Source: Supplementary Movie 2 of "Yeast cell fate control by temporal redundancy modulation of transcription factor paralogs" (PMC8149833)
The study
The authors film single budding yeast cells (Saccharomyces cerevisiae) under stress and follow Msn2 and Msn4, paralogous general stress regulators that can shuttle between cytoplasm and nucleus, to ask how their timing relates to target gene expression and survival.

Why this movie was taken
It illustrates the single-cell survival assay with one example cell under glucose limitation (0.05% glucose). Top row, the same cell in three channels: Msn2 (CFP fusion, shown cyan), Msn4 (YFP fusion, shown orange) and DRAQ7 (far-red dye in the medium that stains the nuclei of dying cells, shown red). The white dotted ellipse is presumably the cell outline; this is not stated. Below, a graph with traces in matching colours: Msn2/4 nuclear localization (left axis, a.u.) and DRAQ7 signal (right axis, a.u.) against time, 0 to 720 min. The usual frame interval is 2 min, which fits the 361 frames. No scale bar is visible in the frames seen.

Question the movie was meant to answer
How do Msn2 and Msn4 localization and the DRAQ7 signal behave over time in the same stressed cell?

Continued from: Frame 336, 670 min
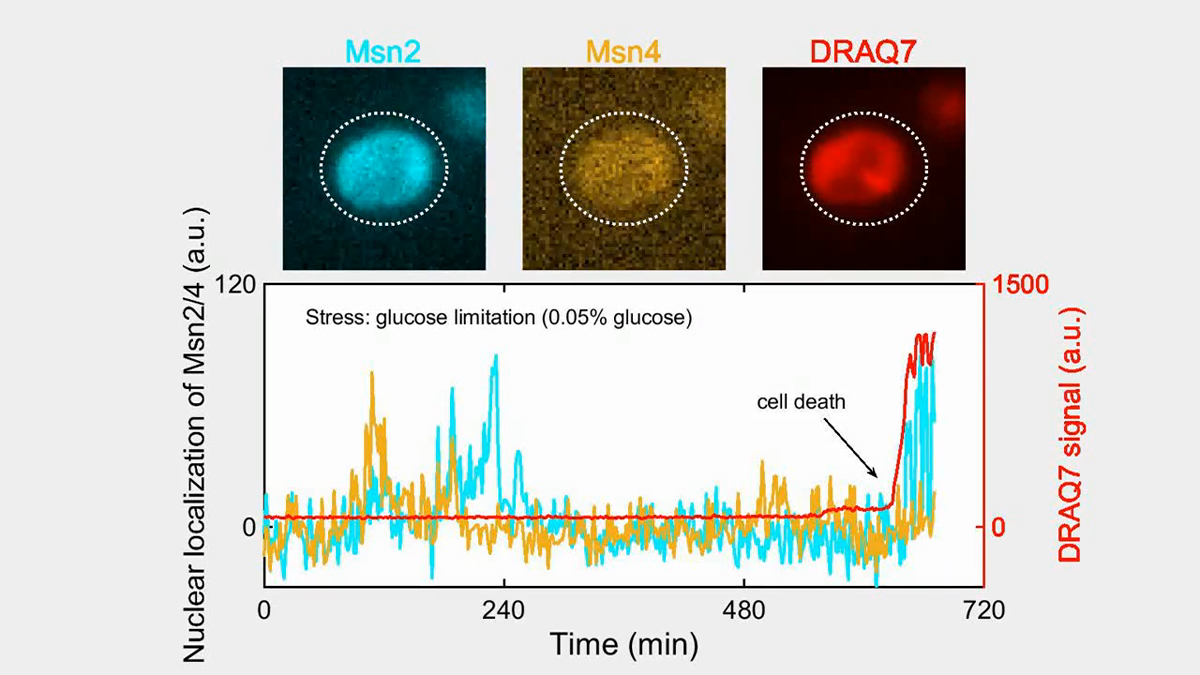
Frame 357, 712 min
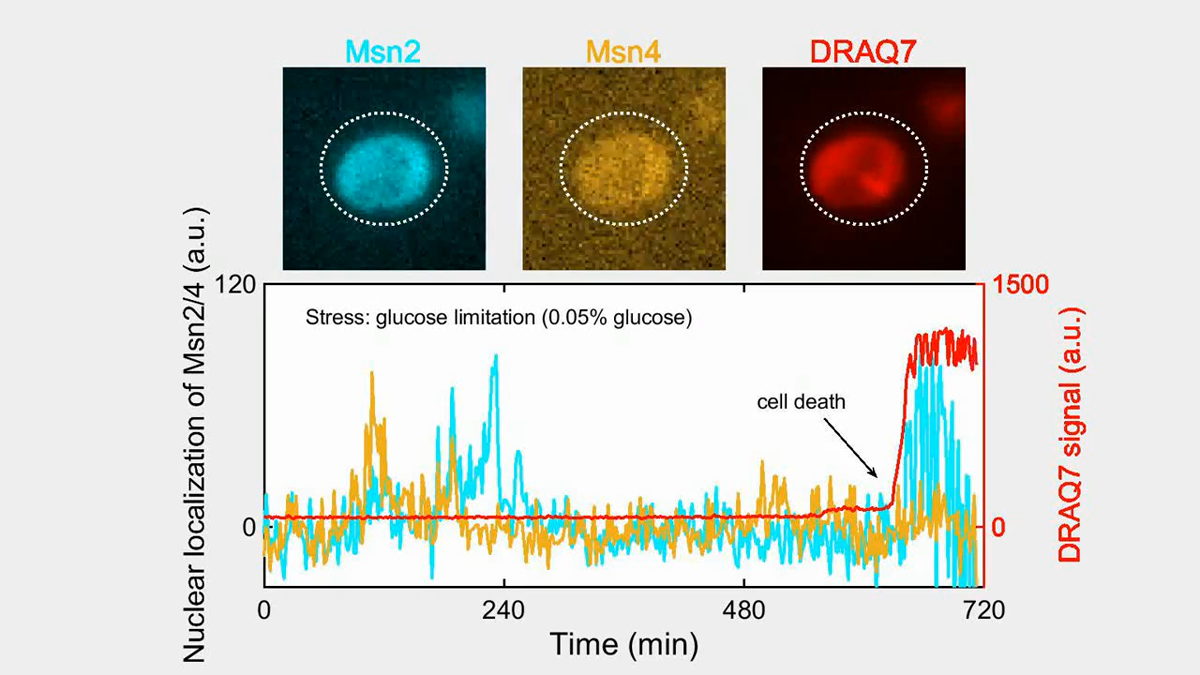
The dead cell has reached a steady state: DRAQ7 fluctuates between about 1,000 and 1,200 without further net rise, as expected once dye inside balances dye outside and most accessible sites are filled. The dense spot, probably the nucleus, and the darker indentation beside it both persist, so the corpse keeps its gross internal layout for over an hour after its membrane failed, with no sign of recovery.

Msn2's score swings from about 80 down past the bottom of the axis within a few minutes, with lower extremes later, yet CFP stays spread through the body. Msn4's score, near baseline until about 690 min, now swings too, to about −25 near 700 min and to the bottom of the axis at 712 min, while its YFP signal stays diffuse. Swings in both directions without matching movement weaken my suggestion of passive Msn2 redistribution. Msn2's score also tends to fall when DRAQ7 dips, so small focus or illumination changes acting on a bright, uneven cell are likelier. Persisting CFP and YFP signals could be retained fusions or autofluorescence, but new synthesis is unlikely in a leaky cell. The interpretable signalling therefore ends before dye entry.

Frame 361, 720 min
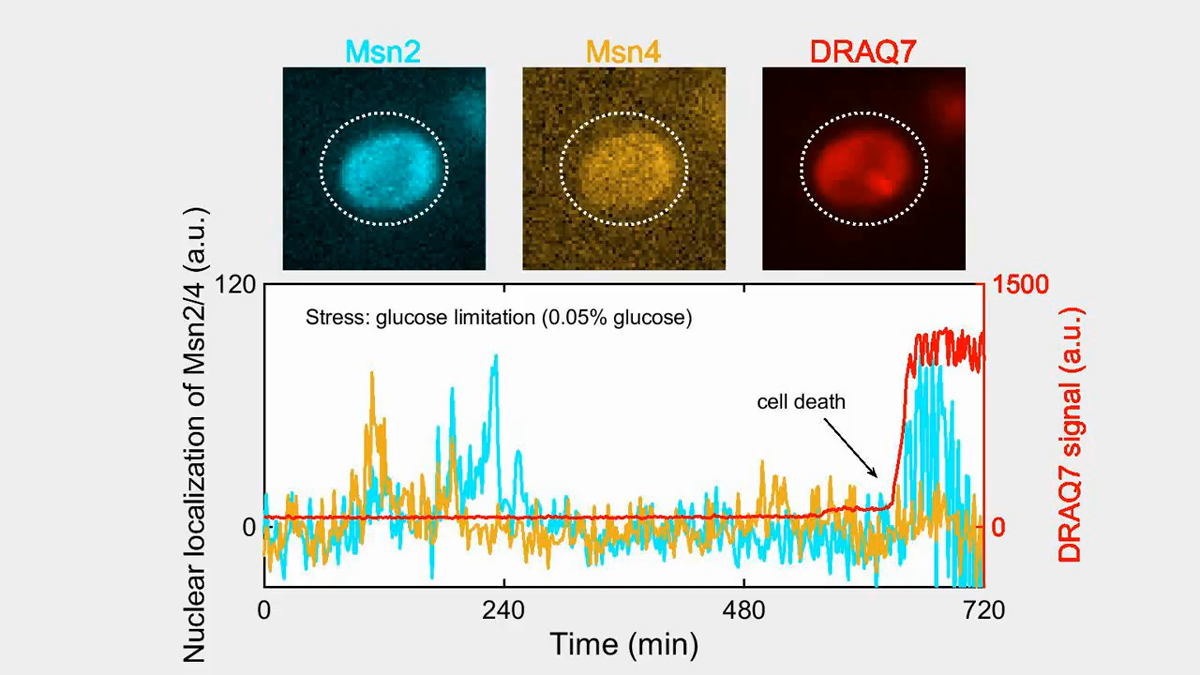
The dead cell shows no further physiological change over these last 8 minutes. DRAQ7 swings between about 1,000 and 1,200 within minutes, with no net rise, while the corpse shifts slightly inside its outline and its dense spot, probably the nucleus, blurs. Dye cannot plausibly leave and re-enter on cue, so small movements or focus changes are the likelier cause. They could also distort the localization scores: Msn2's still reaches the bottom of the axis although CFP fills the body evenly, and Msn4's falls there too, with its YFP signal just as diffuse.

Over the whole movie, this cell had an early Msn4-dominated episode, two brief shared pulses, then Msn2-dominated pulses until about 254 min. A quiet phase of over six hours, with one doubtful Msn4 episode and a growing crescent of displaced cytoplasm, ended in a collapse in size from about 596 min and membrane failure near 628 min. The paralogues can therefore act together or unequally in one cell, and early pulsing did not guarantee survival. One cell cannot show whether that pattern influenced its death.

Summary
Msn2 and Msn4 are ready-made stress activators. In other work, protein kinase A keeps them cytoplasmic while glucose is plentiful, and falling kinase activity lets them into the nucleus within minutes. This cell kept both mostly cytoplasmic until about 100 min, then imported mainly Msn4 in short entries (peak near 75 at 108 min), largely exported by about 126 min. Two brief shared pulses followed, near 174 and 188 min. Msn2 then dominated, peaking near 85 at 232 min and more weakly at 254 min. The cell stayed largely quiet for over six hours, with one doubtful Msn4 episode at 498 to 522 min. From about 380 min Msn2 was pushed into a crescent along one edge. From about 596 min the cell contracted sharply and both channels brightened, and its plasma membrane failed near 628 min. DRAQ7 then flooded in and levelled off between 1,000 and 1,200 by about 650 min. The quiet could reflect adaptation or failing energy supply; the movie measures neither kinase activity nor metabolism. It marks no glucose switch and shows no response like the companion cell's to a marked one, so the cell was probably already in low glucose.

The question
The movie answers this clearly for sequence and timing in one cell, but only partly for real paralogue differences. Both factors pulsed early, sometimes together (174 and 188 min) and sometimes unequally (Msn4-dominated at 102 to 124 min, Msn2-dominated to 254 min), then stayed mostly cytoplasmic while DRAQ7 remained at background. In salt stress, other work found the two closely synchronized in single cells (PMC6874299). DRAQ7 rose slightly from about 556 min, probably mostly light from a dying neighbour, then steeply after 628 min, with no sustained pulse before it. The scores' swings after 640 min are unreliable, because both proteins' signals simply fill the dead cell. Faint Msn4 could hide weak import, and one cell cannot link pulsing to survival.

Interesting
First, the paralogues swapped dominance: Msn4 led the first episode and Msn2 the later ones, and the companion cell in 0.1% glucose shows the same order. Paralogue-specific phosphorylation or transport could cause this. I am fairly sure of the traces, less of the cause, because in both cells the Msn4 signal fades by half or more while Msn2's holds during its pulses, and here Msn4 remained faintly denser at the nuclear site. Swapping the fluorophores and filming phosphosite mutants beside a kinase A reporter would test it; dimmer or rarer illumination would test whether light drives some pulses.

Second, the cell began to collapse about 30 min before dye entry: its projected area fell by about 30% by 620 min and 45% by 638 min, while total CFP and YFP signals rose. Decline therefore began before membrane failure. I am fairly sure of the timing and size. Untagged cells would reveal autofluorescence, and ATP and pH sensors would test for energy collapse.

Third, Msn2 gathered into an edge crescent from about 380 min, sharpest at 540 to 580 min and matched faintly by Msn4, then filled the cell evenly as it shrank. An enlarged vacuole may have displaced the cytoplasm and later collapsed or ruptured; vacuoles do swell in acutely starved yeast (PMC4811765). This is a guess; vacuole membrane and lumen markers, with a nuclear marker, would test it.

